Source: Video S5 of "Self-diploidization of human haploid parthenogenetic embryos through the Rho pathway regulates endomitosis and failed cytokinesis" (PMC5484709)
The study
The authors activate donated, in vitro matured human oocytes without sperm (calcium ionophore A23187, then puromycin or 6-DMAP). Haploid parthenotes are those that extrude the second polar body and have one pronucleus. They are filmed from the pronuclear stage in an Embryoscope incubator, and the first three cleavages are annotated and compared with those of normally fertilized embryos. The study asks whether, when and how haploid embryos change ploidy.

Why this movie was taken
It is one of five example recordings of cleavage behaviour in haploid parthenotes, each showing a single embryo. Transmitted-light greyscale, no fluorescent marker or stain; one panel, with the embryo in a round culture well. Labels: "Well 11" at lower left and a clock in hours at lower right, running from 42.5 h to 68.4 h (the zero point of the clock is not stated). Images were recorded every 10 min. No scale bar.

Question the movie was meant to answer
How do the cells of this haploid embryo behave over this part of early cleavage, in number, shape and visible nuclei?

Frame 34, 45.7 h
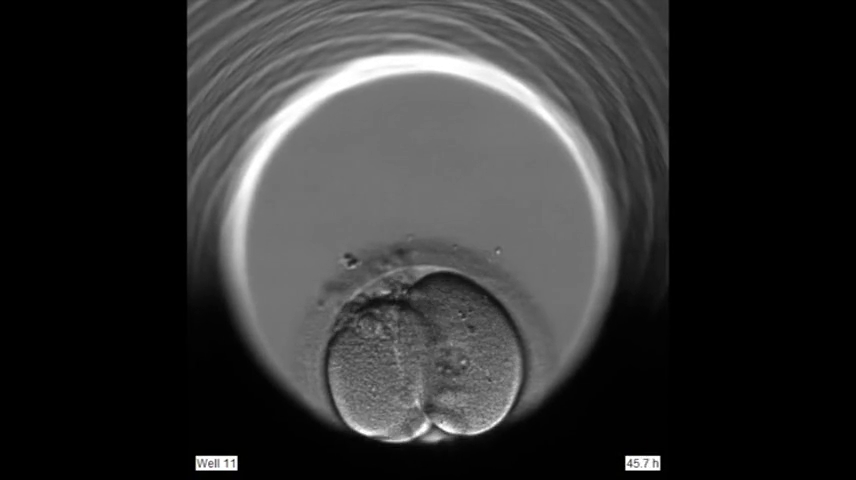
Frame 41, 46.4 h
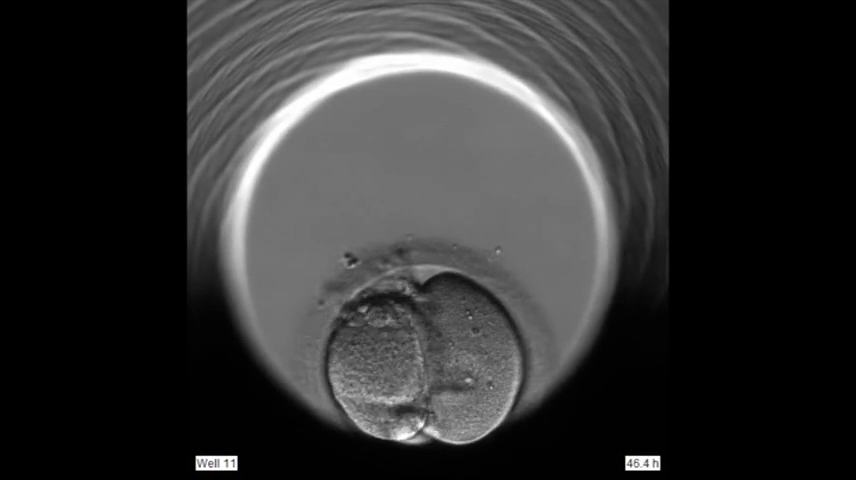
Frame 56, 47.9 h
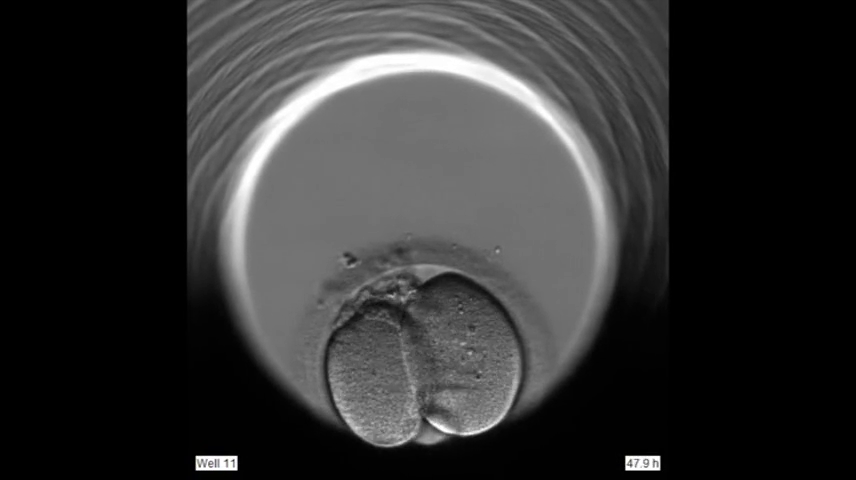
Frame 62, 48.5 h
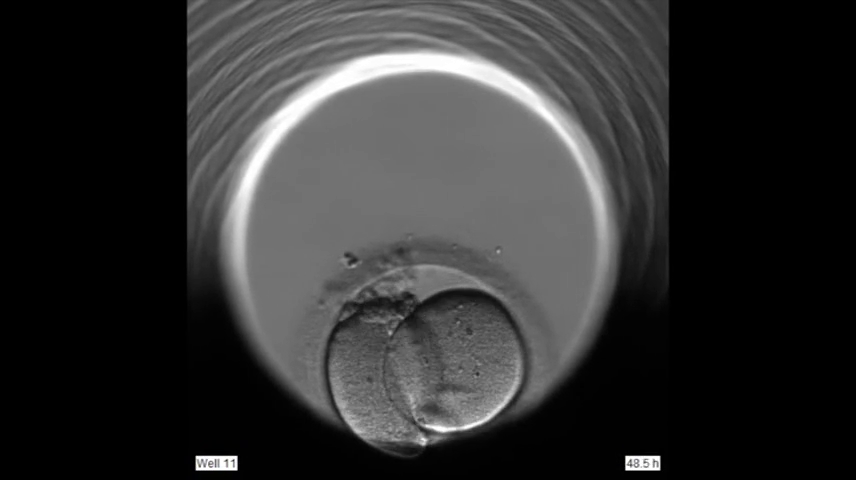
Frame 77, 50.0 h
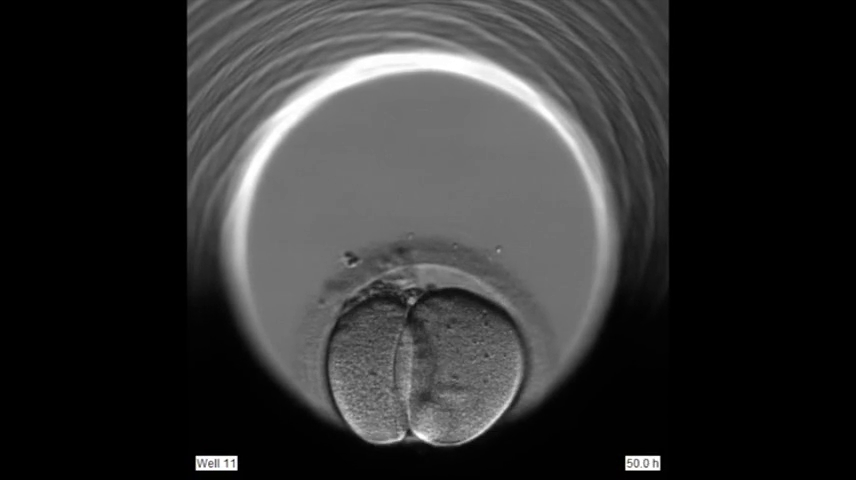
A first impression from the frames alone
The left blastomere may have failed a cleavage hours before the right one divided and re-fused. In the frames the left cell coarsens, draws its granular cytoplasm into a sharp-edged mass with a clear pocket at its end away from the fragments (46.4 to 46.9 h), then refills and stays one cell for the rest of the movie. The right cell looks much the same at 50.7 h, shortly before its own division. By that resemblance (inference), the left cell may also have gone through mitosis or attempted cytokinesis without dividing. If so, one embryo would show two different routes to a doubled chromosome set: failed cytokinesis in one cell and daughter fusion in its neighbour. The caption covers only fusion. A purely cortical contraction in interphase is the main alternative.

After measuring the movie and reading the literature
Neighbouring cell may have tried dividing and failed
In one two-cell human embryo with a single chromosome set, filmed as an example of daughter cells re-fusing, the other, unmarked cell was crossed for about an hour by a furrow-like boundary with cytoplasm on both sides, which then vanished; it may have tried and failed to divide about four hours before its sister, but its nuclei could not be seen.

The decisive test is missing: no nucleus or DNA content of the left cell can be read from this movie. Averaging images did not show nuclei there, nor the two nuclei the paper marks in the right cell. What follows concerns one event in one cell of one embryo.

The movie is the paper's example of blastomere fusion. Its figure marks only the right-hand cell, which divides near 51 h and is one cell again later. Had the left-hand cell already tried to divide?

Something real happens there. In seven distinct images, about 46.2 to 47.1 h, a dark band with a bright rim starts beside the right cell, spreads across the left cell, shifts toward its lower pole and disappears. Inside the cell the band is 66-116 grey levels deep, and above 40 in no other part of the movie. The cell is still single at 68.4 h.

The first reader's description needs correcting. The 'clear pocket' is not clear: its fine texture matches the same cell's cytoplasm, while fluid under the zona is several times smoother. The right cell's pocket at 50.7 h is smooth and essentially cell-free. The two cells do not look alike, so the argument from resemblance fails. Coarsening fails too, because it recurs in the left cell without an event.

The corrected picture still favours the idea. A boundary with cytoplasm on both sides is what a deep furrow gives and a simple retraction does not. A completed cleavage in Video S1 gives a band of the same strength. Against this, the known failed cytokinesis in Video S2, seen in profile, gives no such band, and S1 shows a crisp second membrane that is absent here. The duration, about 1.1 h, is shorter than the paper's failed-cytokinesis median of 1.95 h, but inside its plotted range. I put attempted and reversed cytokinesis at about 60%. A reversible cortical contraction, or a tilted cell edge out of focus while the cells slid past each other, accounts for most of the rest. Mitosis, ploidy doubling and cause are untested.

As biology this is close to known results. The source reports second-cycle failed cytokinesis in 2 of its 20 cases, and mouse haploids often show furrows that form and regress at the second division. What the source does not describe is that its fusion example may also contain a failure in the sister cell. The original focal stack could decide: two nuclei in the left cell after 48 h would support it; one intact nucleus throughout would refute it.

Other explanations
1. Cortical contraction or pseudo-furrow without chromosome segregation, about 22%. For: short, fully reversible, no nuclei seen. Against: a boundary across the whole cell with cytoplasm on both sides.
2. Overlap and repositioning: the cells shift from overlapping to side by side in frames 33-41, so the band could be an out-of-focus edge of a tilted cell, about 15%. For: single focal plane, no crisp second membrane, and overlap alone gives such bands in S1 and at frames 110-131. Against: in the left-cell interior the strong band is confined to frames 41-50 and the upper mass changes shape with it.
3. Polar body or fragment passing under the cell, about 3%. For: a bright body at the cleft. Against: it is far narrower than the band, about 80 px.
4. Video or focus artefact: effectively excluded; seven distinct images evolve smoothly while background mean brightness and texture stay flat.

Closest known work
Nearest: PMC12800424 (mouse haploid parthenotes; opened, passages only). Same: cytokinesis failure at the second mitosis, often a furrow that formed and regressed, leaving two-cell-sized cells with doubled ploidy; over 20% of blastomeres had second-mitosis defects (nondisjunction and others included). Differs: mouse, chromatin labelled; the passages read do not compare sister cells.
PMC5484709 (source, opened): same species, preparation and kind of event, mostly first cycle; does not mention this cell.
PMC9356443 (reverse cleavage in biopsied human embryos; opened, passages only): groups fusion and failed cytokinesis as one class; its title covers recurrences. The passages did not show whether both occur in sister cells.
PMC8982894 (mouse periodic cortical contractions; not opened, search result only): supports the contraction rival; detectable in most embryos only after the second cleavage.
Left as new: only the pairing, in one human embryo, of a possible regressed furrow with the published fusion in the sister cell.

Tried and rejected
Resemblance to the right cell at 50.7 h: rejected, that pocket is nearly texture-free and the left compartment is not. Coarsening as a mark of mitosis: rejected as nonspecific. Texture in the other movies: confounded by edges entering the box. First slope control in S1, S2 and S4: dominated by outer edges or debris, replaced by interior boxes. Nuclei by averaging: uninformative, failed its positive control. A dark oval in the left cell beside the interface (frames 1-33) is lost by frames 35-36, just before the event; it could be a nucleus breaking down, a vacuole, or a feature lost as the overlap cleared.

